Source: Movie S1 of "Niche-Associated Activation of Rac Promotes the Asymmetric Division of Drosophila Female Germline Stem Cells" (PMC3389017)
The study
Female germline stem cells (GSCs) sit against a niche of somatic cells, including cap cells, at the anterior end of the germarium in the ovary. The authors ask how the orientation of GSC division and the response to niche signals are controlled, and test what the small GTPase Rac does in this.

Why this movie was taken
It is part of the basic description of centrosomes in living interphase GSCs, with no Rac perturbation stated. Green is GFP-tagged Centrosomin (GFP-Cnn), a pericentrosomal protein expressed in the germline with the nos-Gal4 driver; it marks centrosomes. Red is the live DNA dye Draq5, which labels nuclei of the somatic niche cells and, less strongly, of anterior germline cells. The boundary between GFP-Cnn and bright Draq5 marks the cap cell-GSC interface. Two GSCs are in focus. Single panel, two colours merged; each frame is a projection of eight 1 µm confocal slices, one frame per minute for about 30 min, 63× water lens. No scale bar or clock is given.

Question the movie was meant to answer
Where are the centrosomes of a living GSC relative to the niche interface, and do their positions change over time?

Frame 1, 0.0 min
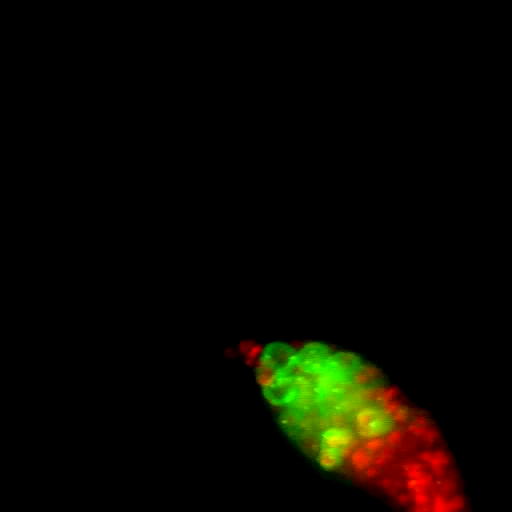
Female germline stem cells (GSCs) sit against somatic cap cells, which hold them by adherens junctions and supply short-range BMP signals that keep them undifferentiated. From other work, GSCs usually divide perpendicular to this interface, so one daughter keeps niche contact and the other is displaced and becomes a cystoblast. Centrosomes help form the spindle poles, so their interphase positions could foreshadow that axis. This is disputed: one study found no consistent interphase position in female GSCs, and correct spindle orientation even without centrosomes (PMC1971134). The movie asks whether they stay fixed relative to the niche or move.

At the start, Draq5-rich somatic nuclei form the anterior tip, and one probable cap cell nucleus lies between the two GSCs. Both GSCs appear to be in interphase: GFP-Cnn fills their cytoplasm but is excluded from a rounded, apparently intact nucleus, with no spindle arrangement. The GSC next to the tip has one compact Cnn focus on its niche side and another signal toward its posterior side, which fits a duplicated, separated pair, although the projection could overlay a neighbour's centrosome. In the other GSC, a small focus lies beside the cap cell, and a blurred spot sits at the nuclear margin facing the first GSC. Its broad posterior patch is as bright as clear centrosomes elsewhere, so it could be cytoplasmic Cnn, a centrosome of this GSC or a neighbour's. Further back are Cnn-expressing germline cells, then densely packed somatic nuclei, probably mostly follicle cells.

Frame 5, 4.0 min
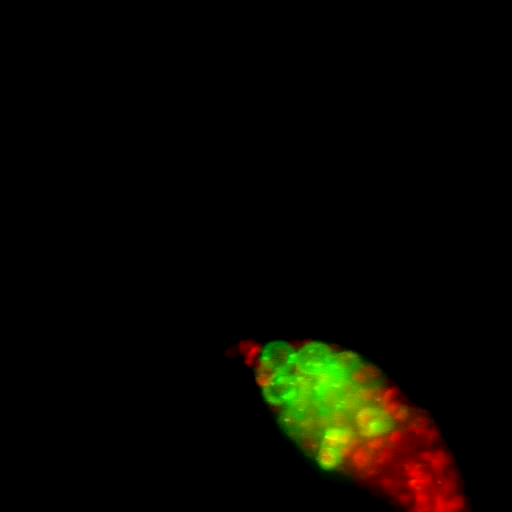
One centrosome candidate moves while the others hold. In the second GSC, the spot at the nuclear margin facing the first GSC slides along that margin toward the posterior by about a fifth of the cell's width in four minutes, roughly half of it in the blurred first minute. Nearby Cnn foci barely shift, so the tissue does not carry it. It could be this GSC's second centrosome travelling around the nucleus, or a neighbour's crossing the projection. The small focus beside the cap cell is present every minute and moves much less, and the broad posterior patch stays.

In the GSC next to the tip, one Cnn focus stays on the niche side and the other signal stays toward the posterior, with the Cnn-poor nucleus between them. Shifts here are under a tenth of the cell's width. That persistence supports a separated pair, and an attachment to cortex or nucleus could explain it, though neither is labelled and four minutes is short.

Neither GSC shows the strong Cnn accumulation or spindle expected in mitosis. The visible nucleus alone would not exclude mitosis, because female GSCs divide with an intact, though permeable, nuclear envelope (PMC11586520).

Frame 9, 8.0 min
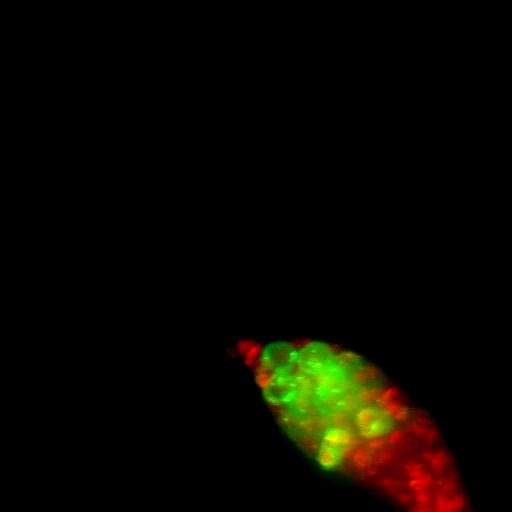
Over eight minutes, the centrosomes in the GSC beside the tip keep their arrangement relative to the niche. The niche-side Cnn focus stays near the somatic interface, and the posterior Cnn signal remains across the nucleus. That posterior signal becomes uneven with a brighter upper spot, but this is too small and poorly resolved to call centrosome splitting or movement. Persistence through successive minutes makes active anchoring more plausible than chance placement, although a centrosome that simply diffuses slowly would look similar.

In the second GSC, the niche-side focus also holds, while the spot at the nuclear margin creeps a little further toward the posterior, more slowly than in the first minutes. The two are now about 100° apart around the nucleus, against roughly 80° at the start. If both belong to this GSC, its centrosome pair is still separating: one member stays at the niche and the other moves away. The broad posterior patch keeps its size, so its nature is still open. The Draq5 signal in this nucleus and the adjacent probable cap cell nucleus becomes clearer, probably through slight focal drift or dye uptake; chromosomes do not visibly condense. Both GSCs keep a Cnn-poor nucleus, so they still appear to be in interphase.

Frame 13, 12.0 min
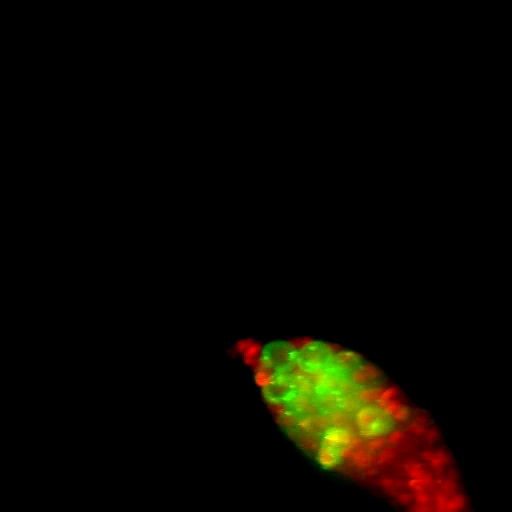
The moving spot in the second GSC slows to a stop. It drifts slightly further along the nuclear margin until about 11 minutes, then rests just beside the broad posterior patch. Since the first minute it has travelled about a quarter of the cell's width, in small steps in one direction, while a neighbouring Cnn focus stayed put. Such a path fits transport around the nucleus to the side away from the niche better than a focal jump, but the spot could still belong to a neighbouring germline cell. The small Cnn focus beside the cap cell meanwhile stays at the Draq5 boundary in every minute of this interval and stands out best at its end, so it is probably a real niche-side centrosome.

In the GSC beside the tip, the niche-side and posterior signals remain on opposite sides of the nucleus. Persistence there and at the second GSC's niche side suggests anchoring, whose molecular basis is not visible here.

Behind the second GSC, one Cnn focus vanishes between 8 and 9 minutes as another appears about a quarter of a cell width away. A second focus nearby, visible from the start, does not step with it, so the tissue did not shift. Either that centrosome hopped, or one left the imaged stack as another entered.

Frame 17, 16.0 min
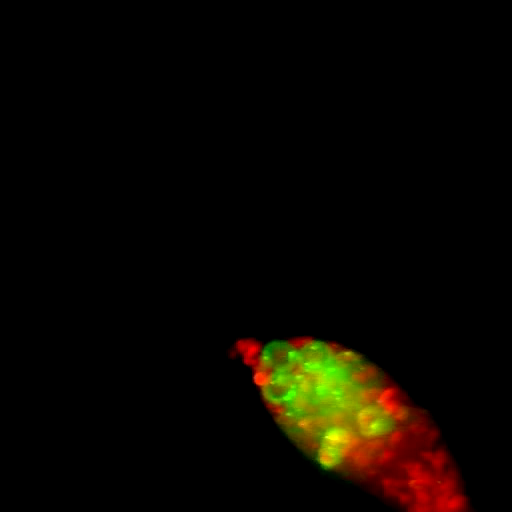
All the GSC centrosome signals now stay in place, including the one that had been moving. In the GSC beside the tip, the niche-side and posterior Cnn signals still face each other across the nucleus. In the second GSC, the small focus at the cap-cell interface persists, and the candidate partner rests beside the posterior patch. If that spot is this GSC's centrosome, the cell has gone from separating its pair to holding it.

The probable cap cell nucleus appears to edge outward, but its Draq5 signal is also rising to the limit of the display, which widens its outline. Its inner edge, facing the Cnn focus, hardly moves. The steady focus therefore does not tell us whether the centrosome is held inside the GSC or coupled to the interface.

Somatic nuclei below the second GSC and a Draq5-positive nucleus between germline cells become clearer around 15 minutes, probably through slight focal drift. Both GSC nuclei still exclude Cnn, and neither cell shows signs of mitotic entry.

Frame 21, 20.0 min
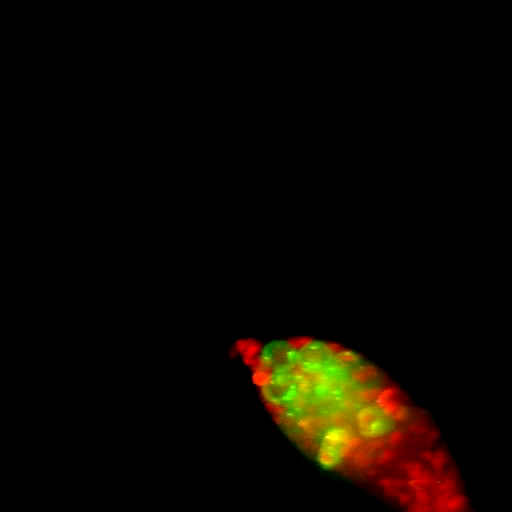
The GSC centrosomes keep their places, and the candidate partner in the second GSC has now been still for about eight minutes. In the GSC beside the tip, the niche-side Cnn focus and the posterior Cnn signal remain across the nucleus from each other. In the second GSC, the small focus stays at the cap cell boundary. So both niche-side foci have been steady throughout, while the one candidate that moved did so early and then settled. Twenty minutes without visible wandering favours restraint of the niche-side foci over free diffusion. Microtubules are only one possible tether: interphase GSC centrosomes carry little pericentriolar material and are described as unable to nucleate microtubules (PMC11586520). An attachment to the nuclear envelope or cortex would look the same.

Just behind the second GSC, two Cnn foci now lie closer together than they did at 9 minutes, and the weaker one has sharpened a little. The two could be a centrosome pair in one germline cell, or belong to neighbours. Cytoplasmic Cnn around the second GSC nucleus dims slightly as Draq5 in several somatic nuclei strengthens, more likely from bleaching, dye uptake or focal drift than from Cnn loss. Both GSCs still appear to be in interphase.

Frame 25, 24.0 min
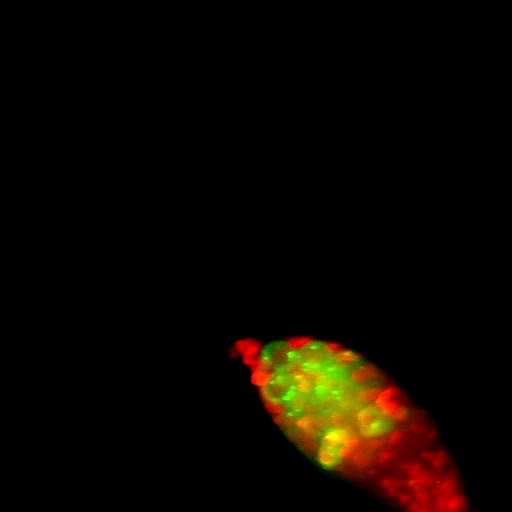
The GSC centrosomes remain parked. In the GSC beside the tip, the niche-side Cnn focus and the posterior signal stay on opposite sides of the nucleus. In the second GSC, the small focus is still at the cap cell boundary, while the probable cap cell nucleus looks wider and less round as its Draq5 signal brightens. The candidate partner stays where it settled, at the upper end of the posterior Cnn patch, but its ownership is still uncertain.

Just behind this GSC, the two Cnn foci remain distinct and lie slightly closer than four minutes ago. That fits a pair drawing together in one germline cell, although two neighbours shifting slightly, or a change in depth, would look the same.

GSC cycles last about 15 hours, most of it G2 (PMC8489027), so these minutes sample little of interphase. The earlier slide of the candidate partner already suggests that not every centrosome is fixed, even within this window. Both GSC nuclei still exclude Cnn, with no sign of mitotic entry.

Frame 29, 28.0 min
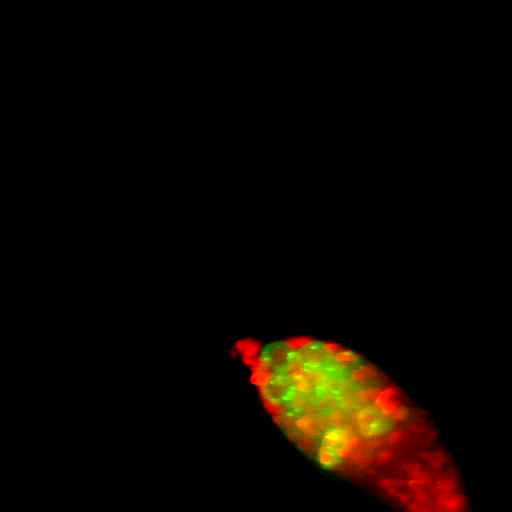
The GSC centrosomes hold their places to the 28th minute. In both stem cells a Cnn focus stays on the niche side of the nucleus; in the second GSC it remains at the edge of the probable cap cell nucleus, somewhat fainter as Draq5 brightens around it. The posterior signals persist too, though the second GSC's candidate partner still cannot be assigned with certainty.

So within this movie, each GSC probably keeps one centrosome beside the niche, and only the second GSC's candidate partner has moved. That would give the next spindle a niche-proximal pole in advance, but neither cell divides here, so the link to division axis is untested. Other live imaging disagrees about interphase: both centrosomes looked randomly placed and mobile until shortly before mitosis, and the anterior one joined the spectrosome, which orients the spindle, only at mitosis (PMC8489027). The steady niche-side foci here fit early anchoring, but two cells cannot settle that dispute, and nothing labelled shows what holds them.

Just behind the second GSC, the two foci also stay close together. Both GSC nuclei still exclude Cnn, consistent with continued interphase.

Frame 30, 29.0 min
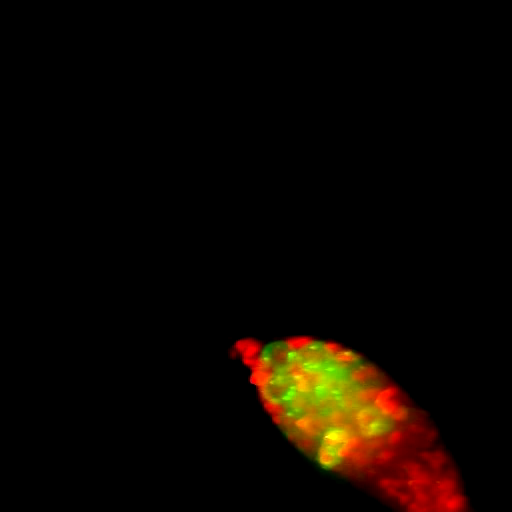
The GSC centrosomes did not visibly move in this last minute. In the GSC beside the tip, one Cnn focus still lies at the somatic interface and the other signal across the nucleus, nearly opposite, much as at the start. In the second GSC, the small focus remains beside the probable cap cell. Its candidate partner ends further from it around the nucleus than it began, beside a beaded posterior patch that may hold the GSC's distal centrosome, a neighbour's, or both.

Over 29 minutes, then, these interphase GSCs probably each keep one centrosome next to the niche, while the partner either stays opposite it, as in the first GSC, or moves away and then stops, as may have happened in the second. A fixed niche-side centrosome with a more mobile partner would let a cell carry niche-derived polarity towards mitosis. Both nuclei still exclude Cnn and no spindle forms. GSC mitosis takes about 22 minutes in other live imaging (PMC8489027), so a cell already dividing should have changed visibly. Whether this arrangement sets the division axis, and what holds it, needs other experiments.

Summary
Germline stem cells (GSCs) adhere to cap cells, which supply short-range signals that keep them undifferentiated. From other work, GSCs usually divide perpendicular to this interface, so centrosomes already placed along that axis could prepare the spindle. Whether they are placed there in interphase is disputed (PMC1971134, PMC8489027).

At 0 min, the GSC beside the tip has one GFP-Cnn focus facing the niche and another Cnn signal across its nucleus. Both remain there at 8, 16, 24 and 29 min. The second GSC also has a small niche-side focus from the start, which stands out better from about 12 min and stays beside the probable cap cell. A second spot in this cell, possibly its partner centrosome, slides about a quarter of the cell's width along the nuclear margin, away from the niche focus, until about 11 min, then stops. It rests beside a beaded posterior Cnn patch, which may include a neighbour's centrosome. A Cnn-poor nucleus and the absence of a spindle for 29 min suggest both cells stay in interphase.

Diffuse Cnn fades while many foci stand out, and Draq5 strengthens in many anterior somatic nuclei and in the GSCs; bleaching, dye uptake and focal drift could explain this. Anchoring through microtubules, cortex or nuclear envelope is possible but unseen.

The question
Partly. Each GSC probably keeps one centrosome beside the niche interface throughout the 29 min. The GSC beside the tip also keeps a signal nearly opposite it, with no clear change in position. In the second GSC the niche-side focus holds, but its candidate partner moves from about 80° to about 100° away around the nucleus by 11 min and then stays nearly still, so positions may not all be fixed. That spot's ownership is uncertain. The projection hides depth and can overlay neighbouring cells, and small movements would be missed. Two cells seen for part of one long interphase cannot exclude later repositioning; other live imaging reports mobile interphase centrosomes (PMC8489027). Neither cell divides, so the movie does not show whether these positions set the spindle axis.

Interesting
1. In the second GSC, the niche-side focus stays while its candidate partner slides away and parks. This could be a centrosome pair separating with one member held at the niche. Before mitosis, the posterior centrosome is known to move further and faster than the anterior one (PMC8489027). Confidence is moderate that the spot moves, because nearby foci stay still, and low that it belongs to this GSC. A membrane marker and a centriole marker in 3D would test it.

2. Two Cnn foci behind the second GSC come closer: their spacing falls by about a third from 9 to 29 min. They could be a pair drawing together in one differentiating germline cell. Confidence is low, because ownership is unknown and one of them appears abruptly between 8 and 9 min as another vanishes nearby. A membrane marker and a centriole marker would test it.

3. Rounded cells in the posterior germarium hold strong Cnn and Draq5 signals throughout. They could be cysts with higher driver expression, or dying germline cells with condensed DNA. That both signals persist is clear; either cause is a guess. Staining for Vasa and cleaved caspase, and comparison with another driver, would separate these.

